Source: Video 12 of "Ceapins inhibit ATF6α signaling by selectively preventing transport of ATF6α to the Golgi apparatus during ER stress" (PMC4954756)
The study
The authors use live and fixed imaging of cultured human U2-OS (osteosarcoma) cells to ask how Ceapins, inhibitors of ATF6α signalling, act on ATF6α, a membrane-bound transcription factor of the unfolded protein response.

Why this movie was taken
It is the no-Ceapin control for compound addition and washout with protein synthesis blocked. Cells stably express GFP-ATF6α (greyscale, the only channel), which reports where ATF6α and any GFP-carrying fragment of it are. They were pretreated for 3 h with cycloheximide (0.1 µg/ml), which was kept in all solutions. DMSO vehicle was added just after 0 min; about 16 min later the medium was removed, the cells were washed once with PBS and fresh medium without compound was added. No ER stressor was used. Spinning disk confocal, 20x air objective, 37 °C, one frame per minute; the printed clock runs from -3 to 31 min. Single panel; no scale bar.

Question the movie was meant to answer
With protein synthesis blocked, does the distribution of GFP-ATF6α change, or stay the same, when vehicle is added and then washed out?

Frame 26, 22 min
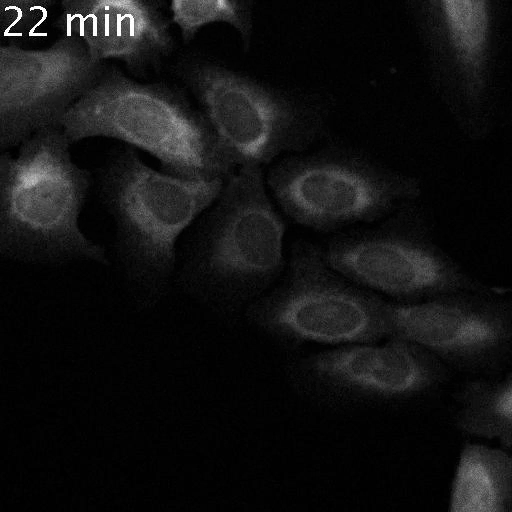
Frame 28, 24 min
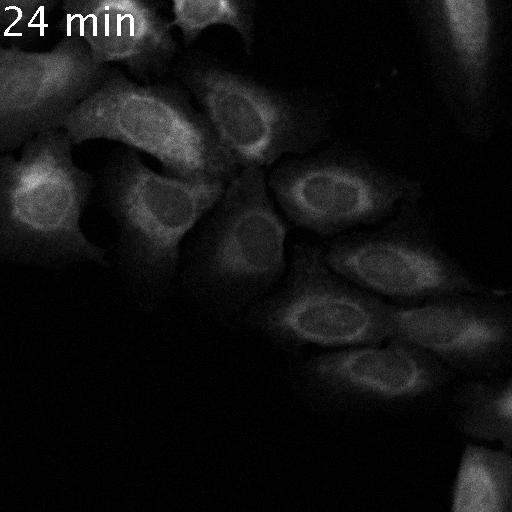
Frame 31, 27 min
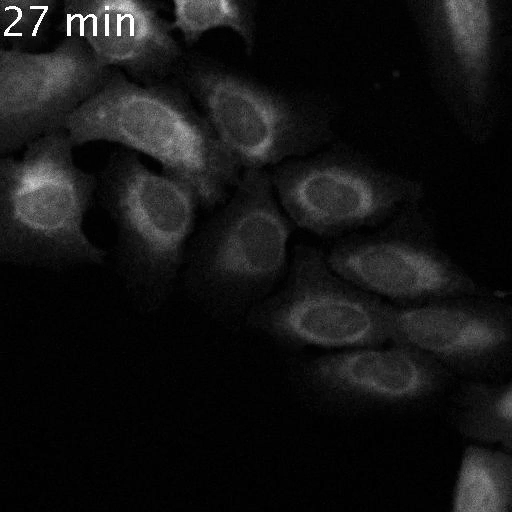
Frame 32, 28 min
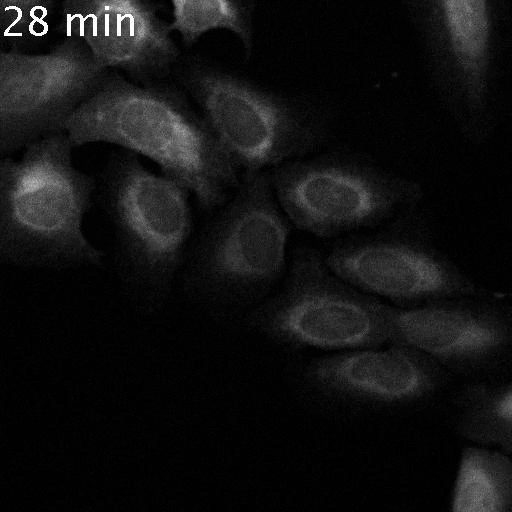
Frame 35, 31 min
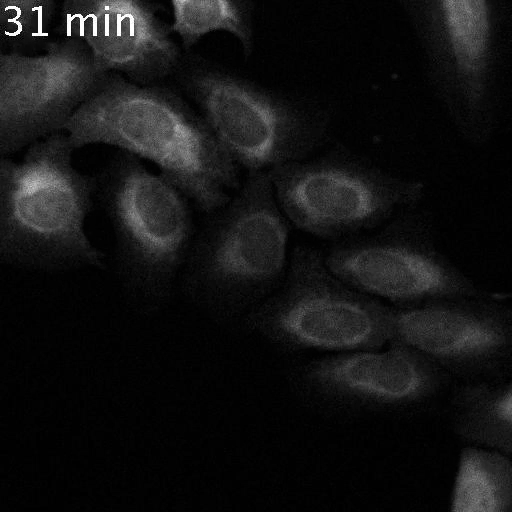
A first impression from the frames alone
One cell loses its arm within a minute and its angular nucleus becomes a smooth, longer oval. Seen: between 26 and 27 min the ER-filled arm disappears, the nucleus shifts away from it by nearly a fifth of its width and loses its corners, and the arm is not rebuilt by 31 min. Neighbours keep their shapes, so stage drift or focus alone does not explain it. Inference: a tensed contact or adhesion that had been holding the nucleus angular let go. The speed, followed by slow settling, fits elastic recoil. It comes about 8 min after fresh medium, but one cell cannot show a link to the wash.

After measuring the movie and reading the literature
A cell arm snaps back and shifts the nucleus
In one cell of a drug-free control movie an arm disappears within a minute and the nucleus slides away from it, turns and gets narrower; similar sudden edge pull-ins appear in three of five other movies opened, so it looks like ordinary cell-edge retraction, with its cause untested.

What could not be tested comes first: one plane, one frame per minute and only an ER marker, so adhesion release, stored tension and nuclear elasticity are inferred. The one available test of the nuclear claim, outline smoothing, came out negative.

The event itself is real, in one cell. The ER-filled arm beneath the bright elongated cell is present at 26 min and gone at 27; signal there falls from 16.1 to 11.2 and 9.4 and does not return by 31 min. It is the strongest local change outside the wash frames. The nucleus moves 5.9 px away in that minute and about 12 px in all; its axis turns from 56 to 34 degrees, and ER gathers on the far side. Neighbours N1, N2 and N4 move about 1 px. N3 shows a 3.2-px step from a failing outline and is excluded.

The shape wording is not supported. Aspect ratio rises from 1.35 to 1.48 because the nucleus narrows (38.1 to 35.5 px), not because it lengthens. Departure from an ellipse is unchanged (4.4 and 4.2%), while neighbour N1 became smoother with no retraction. Part of the 5% area loss is shared by neighbours, and slow rotation preceded the event.

Abrupt one-minute retractions occur in 3 of 5 other movies opened: Video 13 before its wash, Video 10 in its last frame and Video 11. Videos 10 and 11 lack cycloheximide. Neither wash nor blocked synthesis is therefore required, though rates were not compared and 3 of 4 clear events follow a wash. None of the other three events shows a nucleus becoming a smooth longer oval; in Video 11 a smooth nucleus turned compact and angular and ended shorter.

Best explanation, inferred: an attachment at the arm's tip let go and the edge retracted, dragging and squeezing the nucleus. Passive recoil and active contraction are about equally open.

The paper does not report it in the text searched. Figure 2-figure supplement 1A crops this cell out. Its conclusion, that GFP-ATF6alpha localization does not change in vehicle cells, is not contradicted: a cell changed shape, with no foci formed.

Both parts are known in kind: abrupt mesenchymal retraction by adhesion release (PMC10881163) and nuclear shape following moving or retracting boundaries (PMC8730821), which also reports no shape relaxation after stress fibres are cut. What remains new is one measured instance. Actin and adhesion markers at seconds resolution, with retractions counted per cell, would decide the mechanism.

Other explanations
1. Focus or stage shift (about 3%): N1, N2, N4 keep position, sharpness measure 3.07 -> 3.28 -> 3.08; does not explain a local nuclear shift. N3's 3.2-px step is an outline failure.
2. Arm still attached but out of the focal plane (about 7%): not excludable without a z-stack; against it, nuclear shift, far-side ER build-up, area vacated for 5 frames.
3. Active myosin contraction with adhesion release (about 35-40%, a form of retraction): cannot be separated from passive recoil at one frame per minute.
4. Wash or cycloheximide needed (about 5%): Video 13 has a clear event at 14 min, before its wash; Videos 10 and 11 have events without cycloheximide. A change in rate was not tested. Most clear events (3 of 4, this one included) come after a wash, so a contribution is not excluded.
5. Neighbour pushing or replacing the arm (about 10% contribution): the bright cell's ragged tail shows at the vacated place from frame 31, but may only be uncovered.
6. Tensed nucleus springing to a smooth longer rest shape (about 8%): against it checks.

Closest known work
Nearest opened: PMC8730821 (passages), 'Viscous shaping of the compliant cell nucleus': moving cell boundaries transmit stress to and shape a compliant nucleus; rounding in trypsinized cells is attributed to the retracting boundary; removing the cell or cutting abutting stress fibres gave no shape relaxation. Same: nucleus follows a retracting boundary. Differs: review of other cells and designed tests; not a spontaneous U2-OS event.
PMC10881163 (passages opened): fibroblasts show irregular abrupt retractions; mesenchymal tail retraction often appears passive, by release of adhesions. Same: abrupt retraction. Differs: cell type, no nuclear shape.
PMC6414652 (abstract only): adhesion failure triggers sudden elastic recoil of fibre matrix. PMC3972233 (abstract only): nuclear versus cell movement in glioma cells.
Left as new: only this instance, with one-minute numbers for nuclear shift, rotation and narrowing in one U2-OS cell; no new kind of behaviour.

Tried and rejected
Nuclear smoothing by ellipse residual, single and averaged frames: no significant change, and N1 smoothed more without a retraction. First event detector swamped by wash and focus frames; a flicker-corrected one recovers the event seen by eye. Video 1 frame-47 change is dim background or neighbour signal, not a retraction. First crop for Video 13 frame 9 was misplaced; the right crop shows a dark gap opening and the nucleus/ER shifting, less clear-cut. Video 10 nuclear outline fails in frames 31, 33 and 35, so its shape change is by eye. Video 11 outline is unreliable in frames 29-31 and its centroid shift is not drift-corrected, so no number is claimed there. N3 outline failed late in the main movie. The first contour-statistics run crashed. Searches for laser-cut arms and trailing-edge detachment with the nucleus found no closer open paper.

